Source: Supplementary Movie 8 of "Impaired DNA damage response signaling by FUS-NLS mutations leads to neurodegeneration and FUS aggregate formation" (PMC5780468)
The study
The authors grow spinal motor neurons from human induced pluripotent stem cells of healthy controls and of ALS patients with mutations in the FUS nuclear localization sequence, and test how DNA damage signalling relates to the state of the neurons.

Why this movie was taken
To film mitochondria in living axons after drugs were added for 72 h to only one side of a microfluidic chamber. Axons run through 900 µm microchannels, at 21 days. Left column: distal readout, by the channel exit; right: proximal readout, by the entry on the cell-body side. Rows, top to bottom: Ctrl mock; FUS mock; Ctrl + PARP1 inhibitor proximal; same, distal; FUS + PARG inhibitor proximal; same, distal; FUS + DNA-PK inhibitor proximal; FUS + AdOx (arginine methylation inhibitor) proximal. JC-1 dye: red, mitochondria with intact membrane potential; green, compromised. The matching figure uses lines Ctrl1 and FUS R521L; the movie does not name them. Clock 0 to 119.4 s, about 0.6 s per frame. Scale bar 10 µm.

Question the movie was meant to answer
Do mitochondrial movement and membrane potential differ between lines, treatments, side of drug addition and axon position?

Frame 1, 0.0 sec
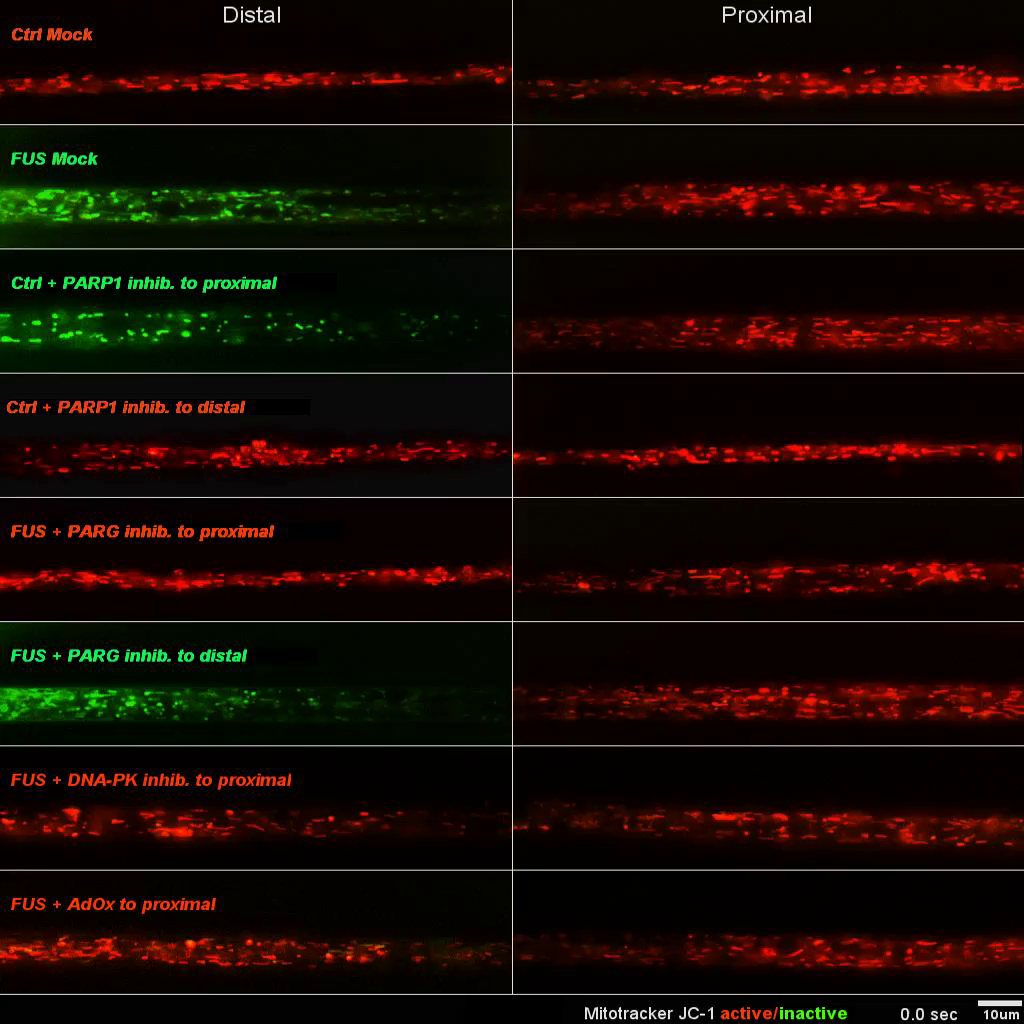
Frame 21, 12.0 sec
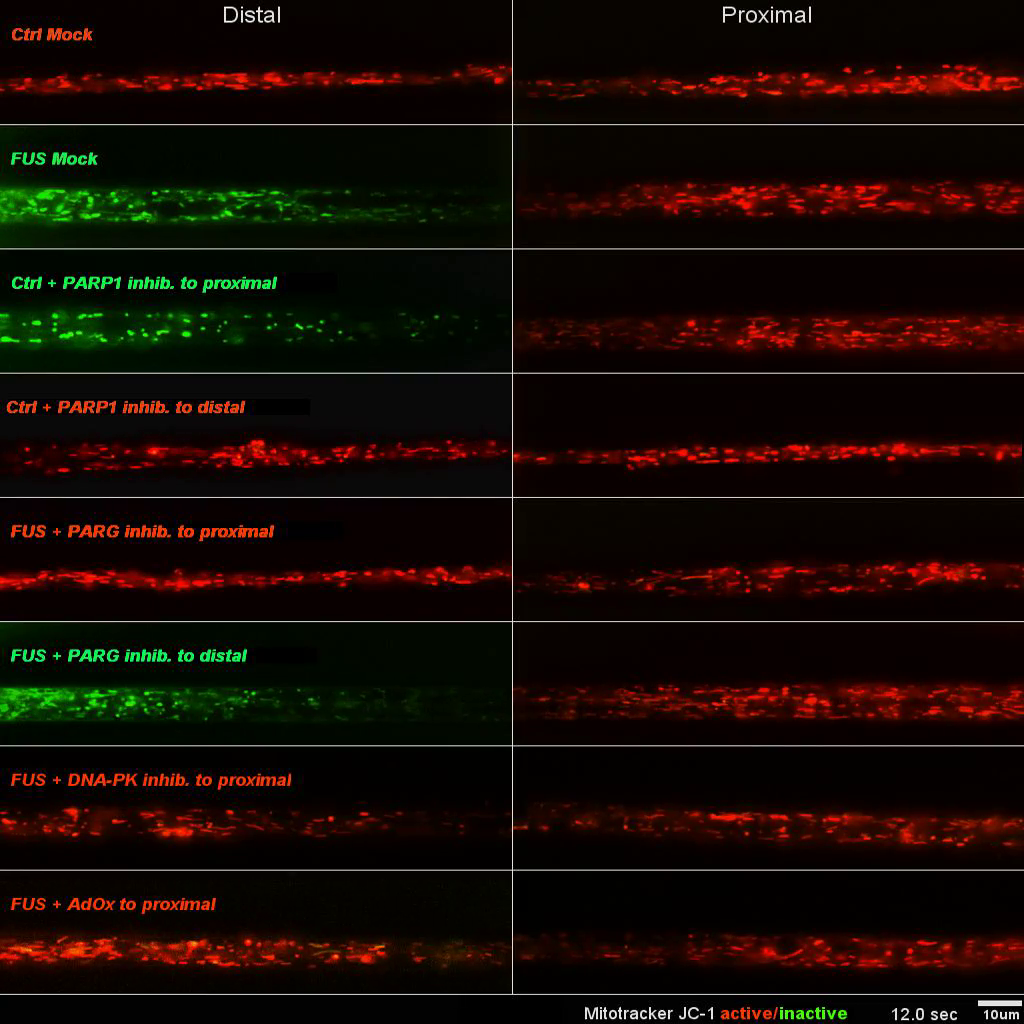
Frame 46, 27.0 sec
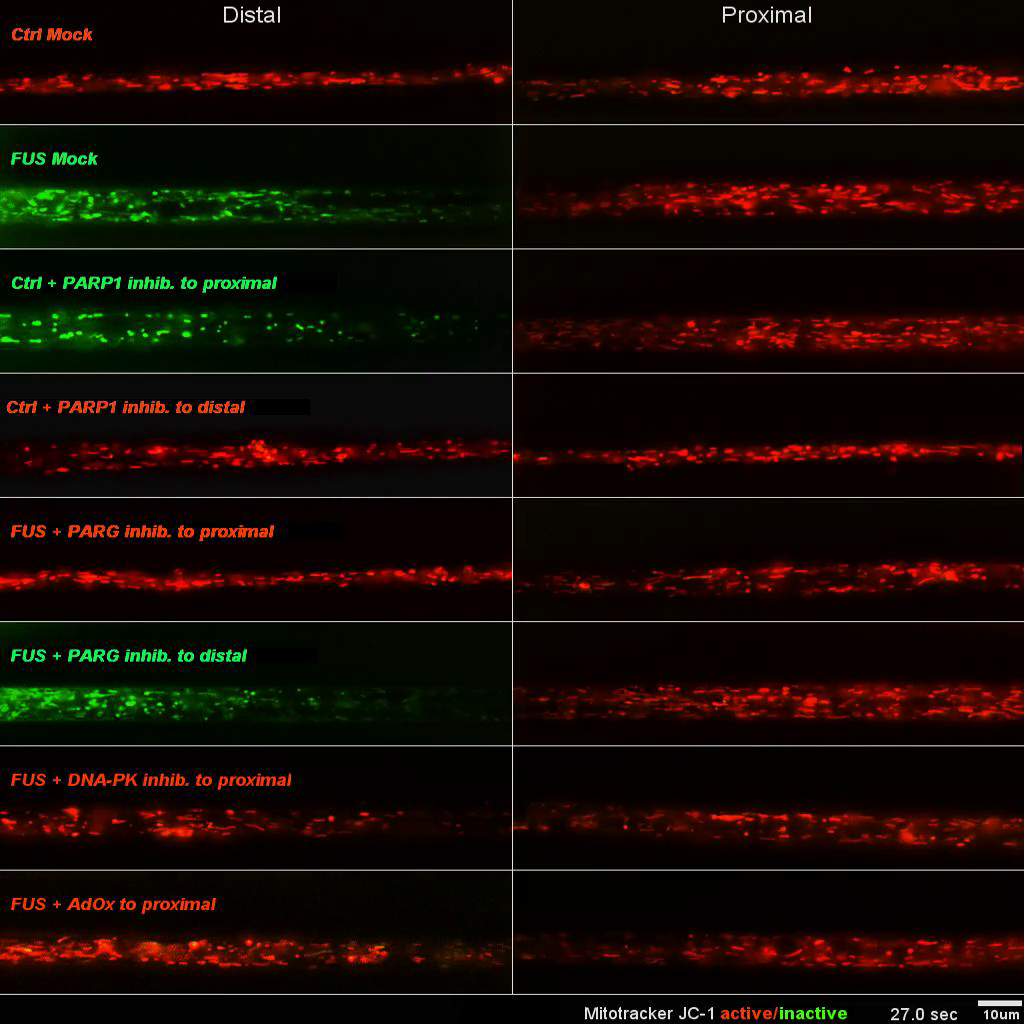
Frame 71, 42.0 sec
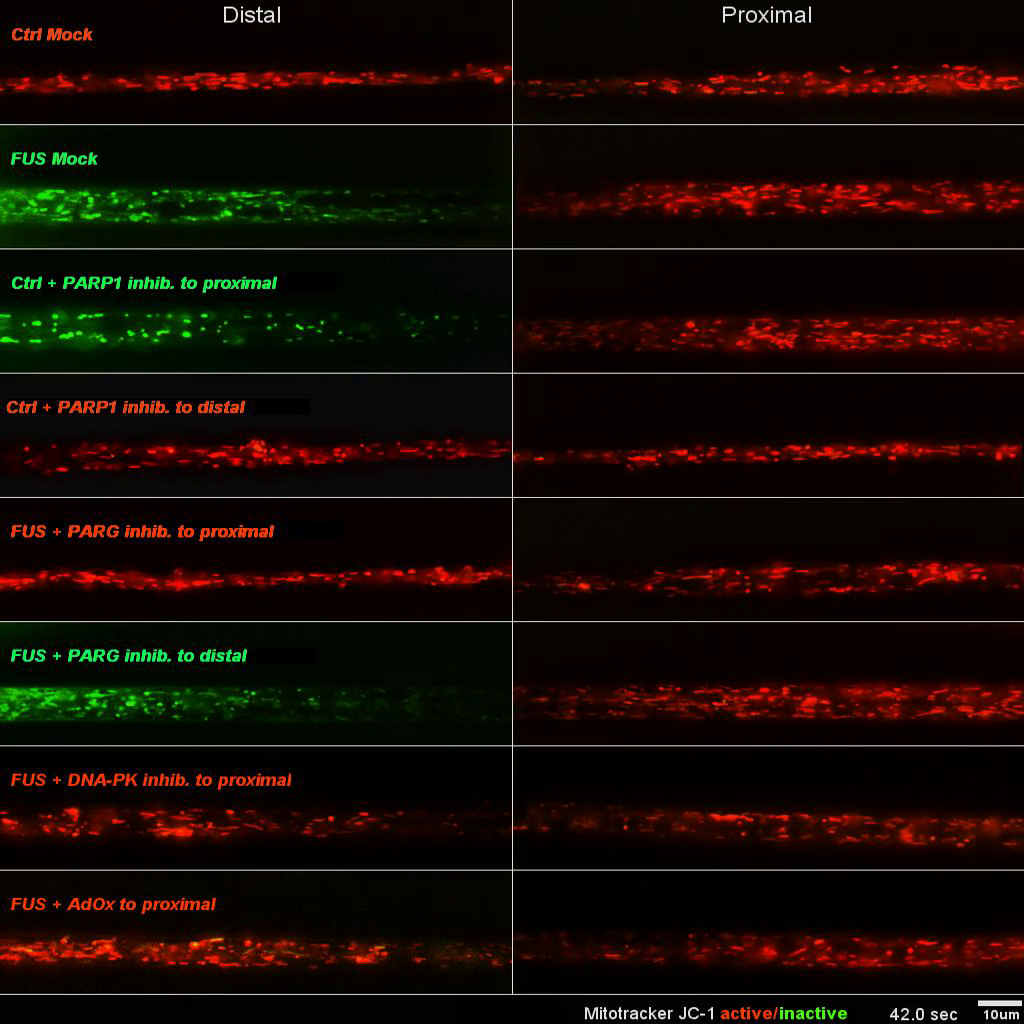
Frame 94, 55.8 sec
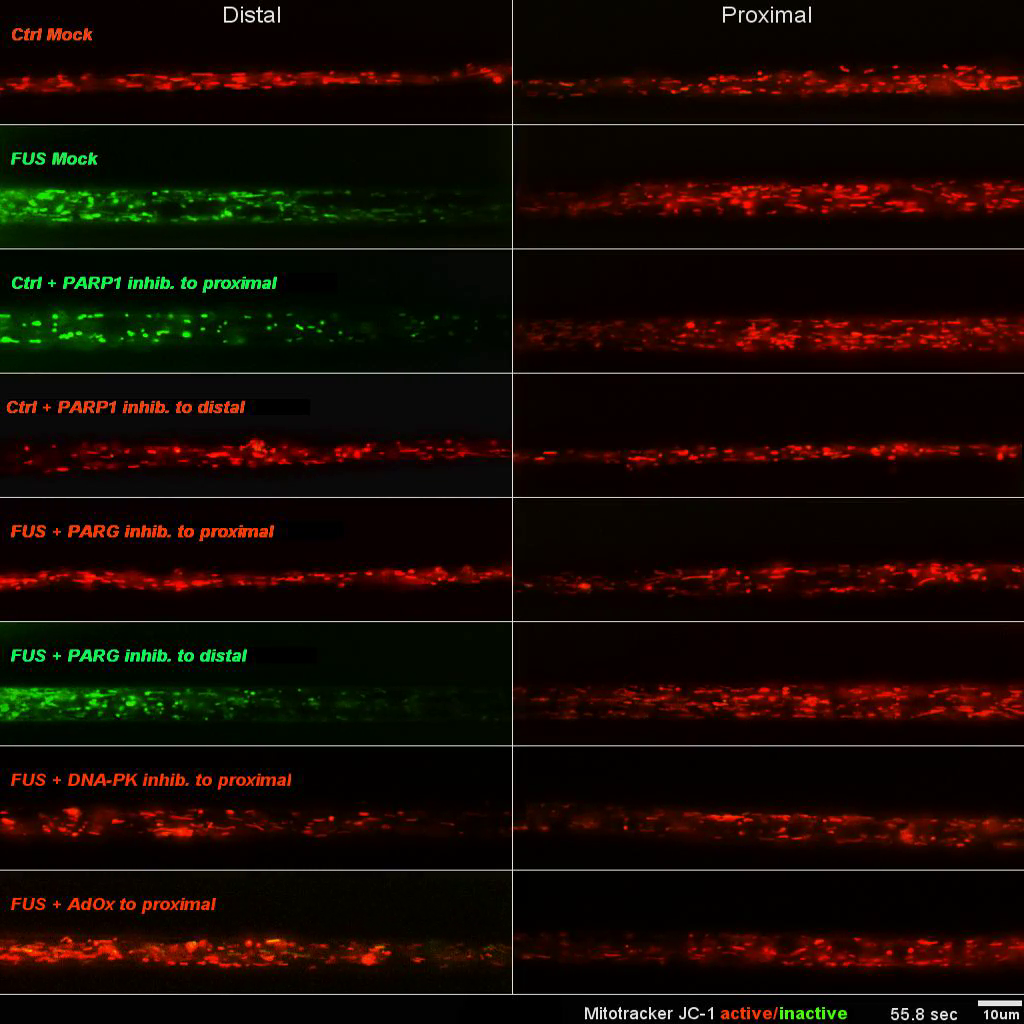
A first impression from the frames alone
Poorly polarised mitochondria run fast in both directions. Frames and notes: a mixed-signal rod runs more than 100 µm toward the soma with a pause near a cluster, while mostly monomeric mitochondria run toward the axon end at up to about 1.4 µm/s. In the fully depolarised bundles, mitochondria with similar monomer signal hardly move. Low JC-1 potential alone therefore does not explain arrest. Inference: the arrest may depend on the state of the whole axon, such as ATP, tracks or motors, and AdOx may restore transport before or without full potential.

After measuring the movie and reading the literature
Half-charged mitochondria still run in one bundle
In one bundle of ALS patient axons treated with a methylation inhibitor, six tracked mitochondria whose dye colour suggests weakened charge still ran at ordinary speed (five toward the axon tip, one toward the cell body), but none was fully discharged and charge itself was not measured independently.

The tests that would decide this finding, TMRM per organelle, ATP and track markers and local uncoupling, cannot be run on the movie. What follows is about colour and motion in one bundle, the only AdOx distal panel.

There, a yellow rod travels 115 µm toward the soma at a mean 0.97 µm/s with a pause of about 9 s, and five tracked green-yellow mitochondria run the other way at 0.9-1.4 µm/s (kymographs). Left is the axon end.

They are intermediate, not mostly monomeric. Their green/red ratio is 0.4-0.6 (rod) and 0.8-1.4 (leftward), against 0.19 for stationary neighbours and 3.3-4.1 in arrested bundles. With one common kymograph measure the gap narrows: leftward 0.67, stationary 0.30, and a quarter of leftward pixels are no greener than stationary ones. All six runners keep red aggregate signal.

Colour lag between the switched filters is at most 0.16 µm and widths match, though B looks longer in green than in red. F is green-yellow from frame 3, so imaging light did not cause it; D's ratio varies along its path. Brightness-matched rightward movers are redder (0.26 against 0.90), which argues against a simple dye-amount effect but leaves axon-to-axon loading open.

The direction bias (0.67 leftward, 0.30 rightward) is absent in the other live distal panels of Movie 8; arsenite-distal in Movie 4 has a smaller bias at low ratios, and FUS-corrected in Movie 3 has moderately green movers at 0.34-0.40. I do not generalise it.

Fully green bundles give 0-15 mover pixels per direction, but FUS mock contains one faint slow track (about 16 µm). Arrest is strong, not total.

So the first inference is half supported: in six mitochondria a lowered JC-1 ratio went with ordinary transport. No fully depolarised one ran at that speed, so an organelle threshold and a whole-axon failure cannot be told apart, and published local damage stops the damaged organelles themselves. 'Transport before potential' under AdOx is not supported: the bundle is mostly red and the paper's AdOx ratios are near control (median 12.4, minimum 4.6).

The paper plots the rescue but uses one mean ratio per movie, first frame only, hiding single runners. Figs 4 and 5 and the supplementary figure pages were not opened as images. Movement of low-potential axonal mitochondria is already described, toward the soma (review). What is left is a small single-bundle case, worth a TMRM check.

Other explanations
1. Dye loading or geometry: less J-aggregate at normal potential (about 35%). For: JC-1 aggregation depends on dye concentration (established knowledge); loading was 1 h at 200 nM, no wash. Against: equally dim or brightness-matched rightward movers in the same bundle are redder (0.25 against 0.50 at 30-60 units; 0.26 against 0.90 at 100-160). Loading differences between axons remain open; deciding test TMRM, not possible here.

2. Optical or display artefact (about 12%). Filter switching is sequential, but R-G offset is at most 0.16 µm and widths match within 1 px. Against that reassurance: runner B is 6 px long in red and 10 in green. Median subtraction over a bright red bundle can lower the measured red excess. Green bleed into red could make runners look more polarised than they are. Within-panel contrast excludes a pure gain difference.

3. Anterograde mitochondria are systematically greener (about 3%). The direction gap is absent in the other live distal panels of Movie 8: Ctrl 0.16 against 0.17; PARP1-distal 0.11 against 0.09; PARG-proximal 0.10 against 0.14; DNA-PK 0.15 against 0.22. In Movie 4, arsenite-distal shows 0.16 against 0.09, a smaller gap in the same direction but at low ratios.

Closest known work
Nearest opened: PMC6566064 (review, passages read), citing work that axonal mitochondria with normal potential go anterograde and those with low potential go retrograde. Same: low-potential mitochondria move. Left as new: 5 of 6 tracked low-ratio runners go anterograde, in one bundle. The primary study (from memory Miller and Sheetz 2004) was not found or opened.
PMC6160719 (passages read): laser or inflammatory damage depolarises and immobilises mitochondria in vivo; healthy ones bypass them in large axons, while small axons get plugged. This speaks for an organelle-level or local cause of arrest, against the reader's whole-axon idea as the only one. Differs: TMRM, mouse nerve.
PMC6233479 (passages read): same chamber approach; confirms right = retrograde, left = anterograde; no JC-1 passage returned.
PMC10252208 (keyword search only): no match for JC-1 or membrane potential.
PMC5636840: search result only, not opened.

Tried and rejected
Colour lag and defocus (offsets and widths; B's length mismatch remains). Panel gain (within-panel comparison). Brightness effect within the bundle (matched bins). Light-induced depolarisation (F green-yellow from frame 3). Duplicated frames. A general anterograde-is-greener rule. Linking movers as 3D objects merged crossing tracks and was dropped. The kymograph method was checked on a synthetic runner: direction correct, 0.79 for 0.76 µm/s, ratio 0.20 for 0.20. Its pixel counts are not independent organelles, and it missed or under-counted the faint slow track in FUS mock. The six tracked runners were chosen by eye as conspicuous, which favours green or bright ones.

